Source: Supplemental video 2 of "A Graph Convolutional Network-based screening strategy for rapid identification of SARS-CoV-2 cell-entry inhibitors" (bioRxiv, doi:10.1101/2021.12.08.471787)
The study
The authors use a graph convolutional network to pick, from large chemical libraries, compounds that might block uptake of cargos that depend on cell-surface heparan sulfate proteoglycans and cortical actin. They then test the picked compounds in cultured human cells, in assays of fluorescent alpha-synuclein fibril uptake and SARS-CoV-2 pseudotyped particle entry.

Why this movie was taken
It belongs to a set of three live-cell movies of actin in untreated cells and in cells treated with one candidate compound, NCGC00115755-02. The caption gives only the video number, so it is unsure whether this one is untreated or treated, and at what dose. The cells express GFP-tagged Tractin (green), a reporter that binds actin, so green shows where actin is. The cell line is not stated for the live movies; U2OS was used for the related fixed-cell actin staining. Single panel, one colour, 20 frames, 396 by 396 pixels. The frame interval, total duration and scale are not stated, and no clock or scale bar is visible in the first and last frames.

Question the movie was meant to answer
How is actin organised in these living cells, and how does it behave over time in this condition?

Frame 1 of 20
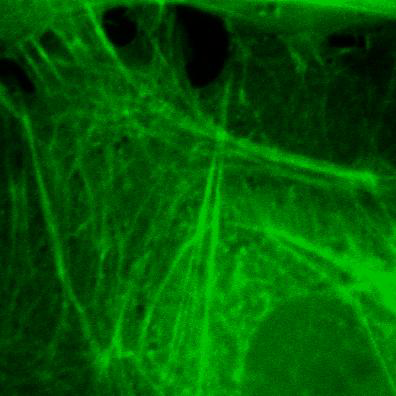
These adherent cells hold their shape and pull on their surroundings with filamentous actin, which GFP-Tractin reports. In such cells, actin normally takes two main forms: contractile stress fibres, bundled by crosslinkers and tensed by myosin II, and a thin meshwork cortex under the membrane, built from both branched (Arp2/3) and unbranched (formin mDia1) filaments (PMC4110400). In U2OS cells carrying the same kind of reporter, stress fibres were described mainly near the base and the mesh at the cortex (PMC7610239). The cortex matters here because uptake of heparan sulfate-bound cargo, such as alpha-synuclein fibrils, often needs actin. The experiment asks whether a candidate uptake blocker alters these networks.

At this moment the actin is well assembled. Long, straight bundles run through the cells and converge on bright nodes, which suggests they are under tension; the nodes may be adhesions or junctions where bundles meet, but no adhesion marker is present to tell. Between the bundles lies a finer mesh, and cells border dark, rounded gaps with bundles running along or toward their edges. A large oval region with weak, even signal is probably a nucleus, with dense actin arching over its side. Small curved and ring-like structures beside it could be actin around vesicles or membrane folds, a guess to test over time.

One frame cannot show turnover, nor whether this cell was treated.

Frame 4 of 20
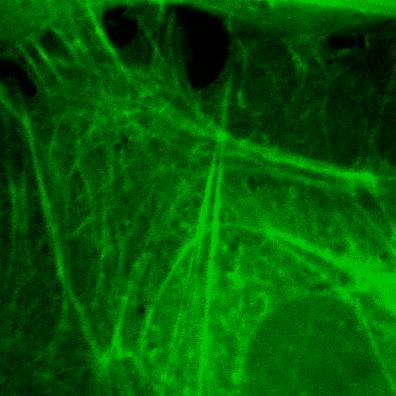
The cell is running two actin populations at different rates: its stress fibres hold steady while the finer actin between them rearranges. The long bundles keep their paths, and their meeting points stay put, including the node where the vertical pair joins the oblique bundle. This fits crosslinked fibres under balanced tension, although individual subunits could still be exchanging within them unseen.

Beside the nucleus, an elongated actin streak gradually gives way to a compact, brighter patch over these frames. Local assembly, myosin-driven gathering of existing filaments, or actin on a moving membrane could each produce this, as could a structure shifting into focus. The curved structure at the nuclear edge persists with only small changes in shape, so it is not a momentary flicker, but without a membrane marker its link to a vesicle stays a guess. A thin strand from the tip of the bundle above the nucleus toward the vertical pair becomes clearer, perhaps by recruiting filaments or by drawing taut.

The fine network is therefore not frozen, whichever condition this is.

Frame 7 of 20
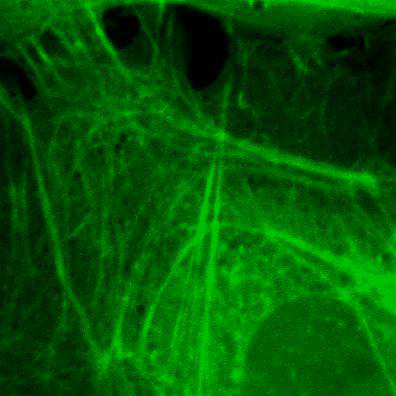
The cell is remodelling its perinuclear actin while its stress fibres stay anchored. The hooked structure at the nuclear edge is still distinct one frame into this interval, then loses its loop, and the compact patch nearby loosens into a mesh of small spots. The hook is therefore longer-lived than a flicker but still transient. Severing and depolymerisation (cofilin, for example), dispersal of filaments, or coat loss from a moving membrane could each explain this. So could movement out of the focal plane, although the neighbouring fibres and nuclear border remain sharp.

The curved bundle branching from the vertical pair does the reverse: its lower arm, initially faint and broken, becomes a smoother, continuous arc with its ends almost fixed. It is probably gaining or aligning filaments, though a small shift in height could look similar. Farther from the nucleus, a sweeping arc also emerges more clearly from the mesh, hinting that loose actin is being gathered into bundles there.

The cell margins are also giving way slowly: the dark gap beside the long lateral bundle is now about 30% larger than at the start, and the smaller rounded gap has begun to widen. Retraction under bundle tension would fit, but tension is not measured here.

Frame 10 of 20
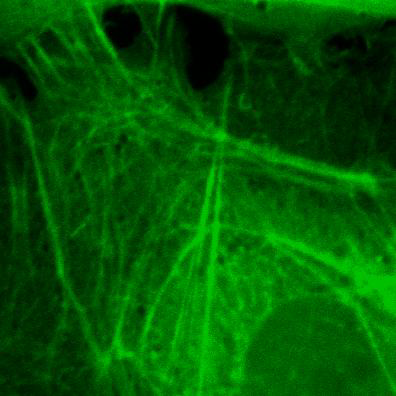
The cell keeps turning over its fine actin around the nucleus while its stress fibres carry on as a stable frame. The bright patch in the mesh beside the nucleus fades step by step, and by the end short, thin strands stand there, several pointing toward the nuclear edge. Disassembly with local regrowth, or filaments being realigned by motors, could produce this; one optical plane cannot separate them from strands moving into focus.

The curved bundle off the vertical pair persists, which supports its earlier strengthening as more than a momentary focus change. The inner end of the thick bundle above the nucleus slips slightly nucleusward while the vertical pair barely moves, perhaps a local tension adjustment.

Beyond the oblique bundle, in the thinner actin, a small L-shaped structure curls into a U. Actin could be bending around a membrane fold or vesicle there, but GFP-Tractin alone cannot show that uptake is under way.

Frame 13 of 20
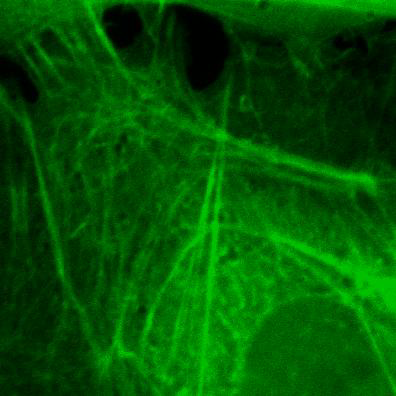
The cell keeps rebuilding its perinuclear actin piece by piece, and one of the new pieces holds for several frames. A thin oblique strand running toward the nuclear edge sharpens early in this interval and then keeps its position, while the short curved strands around it change shape. Filaments may be aligning or being bundled there, possibly anchored near the nuclear envelope, though no envelope marker can show that.

Next to the vertical pair, small actin-poor pockets become a wider, elongated gap edged by bright spots. An organelle or vesicle pushing into the mesh would exclude actin this way, as would local disassembly.

Beyond the oblique bundle, the U-shaped structure now looks nearly closed into a small loop and stays in place. This makes actin around a membrane fold or vesicle more plausible, but a curled filament bundle remains possible.

The main stress fibres and their nodes hold, so the tension-bearing frame appears largely unaffected by this local remodelling. The cell margin is less fixed: the gap beside the long lateral bundle has reached about one and a half times its starting area, which suggests continuing retraction there.

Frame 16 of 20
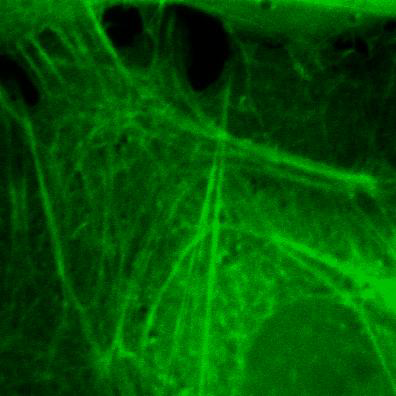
The cell is still breaking and rebuilding its perinuclear actin. The thin oblique strand that pointed at the nuclear edge weakens and then parts into a short upper piece and a patch at its lower end, leaving the region spottier. Severing and disassembly, or loss of whatever bundled it, could explain the break, as could part of it leaving the focal plane; both pieces still lie along the old path. Meanwhile, a short curved strand at the nuclear border becomes more distinct.

A small actin-poor pocket near the foot of the curved bundle, there since the start with a bright spot on one side, seems to move about its own width up along the bundle, darkens and then stops. The spot stays on its trailing side. Transport of an organelle or vesicle with actin gathered behind it would fit, but one pocket closing as another opens is not excluded, and no membrane is labelled. Two more small pockets darken beside the vertical pair, just beyond the thin strand that meets it, while the wider gap persists as the spots around it rearrange.

Beyond the oblique bundle, the small loop dims along part of its outline without travelling in the plane, so there is no sign of inward transport. The main stress fibres hold.

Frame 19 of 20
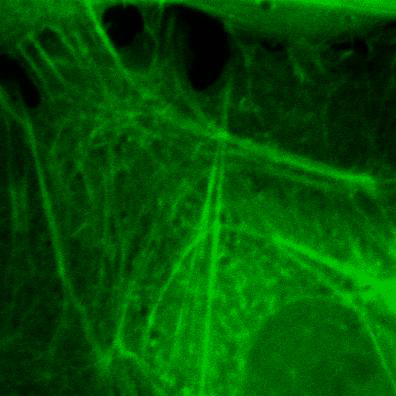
The cell keeps remodelling its fine actin, and the changes now also reach the finer bundles. The short spur at the foot of the bundle beyond the curved one lengthens into a continuous arc, probably by assembly or by gathering of nearby filaments. The curved bundle keeps its path and attachment but loses signal along its lower arm, so its earlier strengthening was not one-way. It may be losing filaments, or part of it may be leaving the focal plane.

Near the nucleus, the oblique strand's upper piece and lower patch are bridged again by a fainter, more bowed line. Its break was therefore not final, which suggests repeated assembly along one track or a strand moving in and out of focus. At the nuclear border, the curved strand gives way to short, separate strands. The two pockets beside the upper vertical pair persist, a further one becomes clear just below them, and the pocket at the foot of the curved bundle keeps its bright edge spot. Organelles excluding actin would fit, but none is labelled.

The main stress fibres and nodes hold. Along the margin facing the neighbouring cell, a slit deepens into a small dark gap, so the contact there is probably parting. Without a matched comparison, this mix of stable and changing actin cannot reveal whether the cell was treated.

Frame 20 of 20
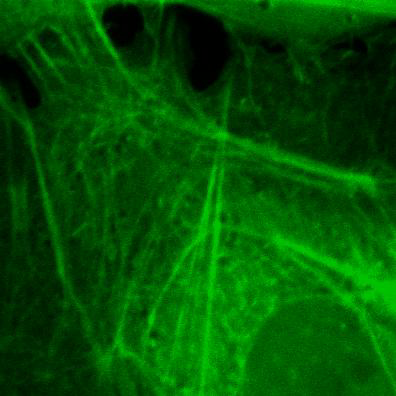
The cell ends the movie with its stress-fibre frame intact and its fine actin still shifting, though one frame step is too short to call these last small changes lasting events. The short strands at the nuclear border now look more like a patch along the nuclear edge, and spots in the neighbouring mesh differ in shape and brightness. Local assembly and disassembly, filament movement or a slight focus change could each do this.

The actin-poor pockets beside the vertical pair persist, one of them still capped by a short strand, so they are steadier than the spots around them. That suits organelles excluding actin, but none is labelled.

Across the movie, the vertical pair, the oblique bundle and their node move only slightly while finer actin forms, curls and breaks up nearby. The exceptions are the thick bundle above the nucleus, which creeps nucleusward, and the cell margins, where the gap beside the lateral bundle nearly doubles. The tension-bearing network therefore survives in this condition while some edges retract, and the fine network is not globally frozen. Whether a compound altered its turnover, or cargo uptake, needs a timed, matched comparison.

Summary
These cells run two actin systems at different rates. Stress fibres, normally bundled by crosslinkers and tensed by myosin II, form a durable frame, while finer actin assembles, rearranges and breaks up between them. From frame 1 to 20, the vertical pair, the oblique bundle and their shared node move only slightly, although subunits could exchange unseen. The frame is not wholly fixed: the thick bundle above the nucleus creeps nucleusward through most of the movie, fastest between frames 7 and 10, and ends about three times as far displaced as the node.

Perinuclear actin changes faster: a hooked structure loses its loop by frame 7, and an oblique strand is clear by frame 13, splits by frame 16 and is bridged again by frame 19. The curved bundle becomes continuous by frame 7, then loses signal along its lower arm by frame 19. Beyond the oblique bundle, actin curls into a small loop by frame 13 that fades in place. Actin-poor pockets open, and one already present at the foot of the curved bundle seems to shift along it by frame 16. Cell margins retract at some gaps throughout. Times are frame numbers only, as the interval is unknown.

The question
The movie answers the question partly. It shows clearly that actin is organised into long bundles meeting at nodes, with a finer mesh between them and around the nucleus (frame 1). It also shows that this organisation is kept while the mesh remodels (compare frames 1, 7, 13, 16 and 20). The bundles therefore do not collapse, and the fine network is not frozen.

It does not give turnover rates, since there is no time scale and no photobleaching experiment, and some changes could be focus shifts. It cannot tell whether the cells were treated, whether the compound altered actin, or whether uptake changed. The other two movies of the set also keep their long bundles, so bundle survival alone does not separate the conditions.

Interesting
1. The dark gap beside the long lateral bundle extends steadily and nearly doubles in area from frame 1 to 20. The smaller rounded gap widens by about a third, mostly by frame 13, and a new slit opens at the margin facing the neighbouring cell, while the largest gap hardly changes. Some cell edges may be retracting under bundle tension. Peripheral shrinkage was also reported after another uptake blocker, BNTX, in U2OS cells with the same kind of reporter (PMC7610239), so a drug effect is an alternative. I am confident of the growth, not of the cause. A matched untreated movie, and a membrane dye with myosin inhibition or laser cutting of the bundle, would test it.

2. The thick bundle, the nuclear border and the fibre passing beside the nucleus shift in the same direction, the nuclear border and fibre about half as far as the thick bundle, while the vertical pair moves least. Actin and nucleus may be mechanically coupled, for example through LINC complexes. Confidence is high for the shift and low for the cause, since slow cell movement or a height change could contribute. Nuclear tracking with LINC disruption would test it.

3. The pocket near the foot of the curved bundle seems to move about its own width along the bundle around frames 12 to 15, with a bright actin spot on its trailing side, then stops. The loop beyond the oblique bundle forms and fades without travelling. These could be organelles or membrane folds meeting actin. Confidence is low, since one pocket could close as another opens. Imaging membrane, endosome markers and labelled fibrils together, in three dimensions, would test it.

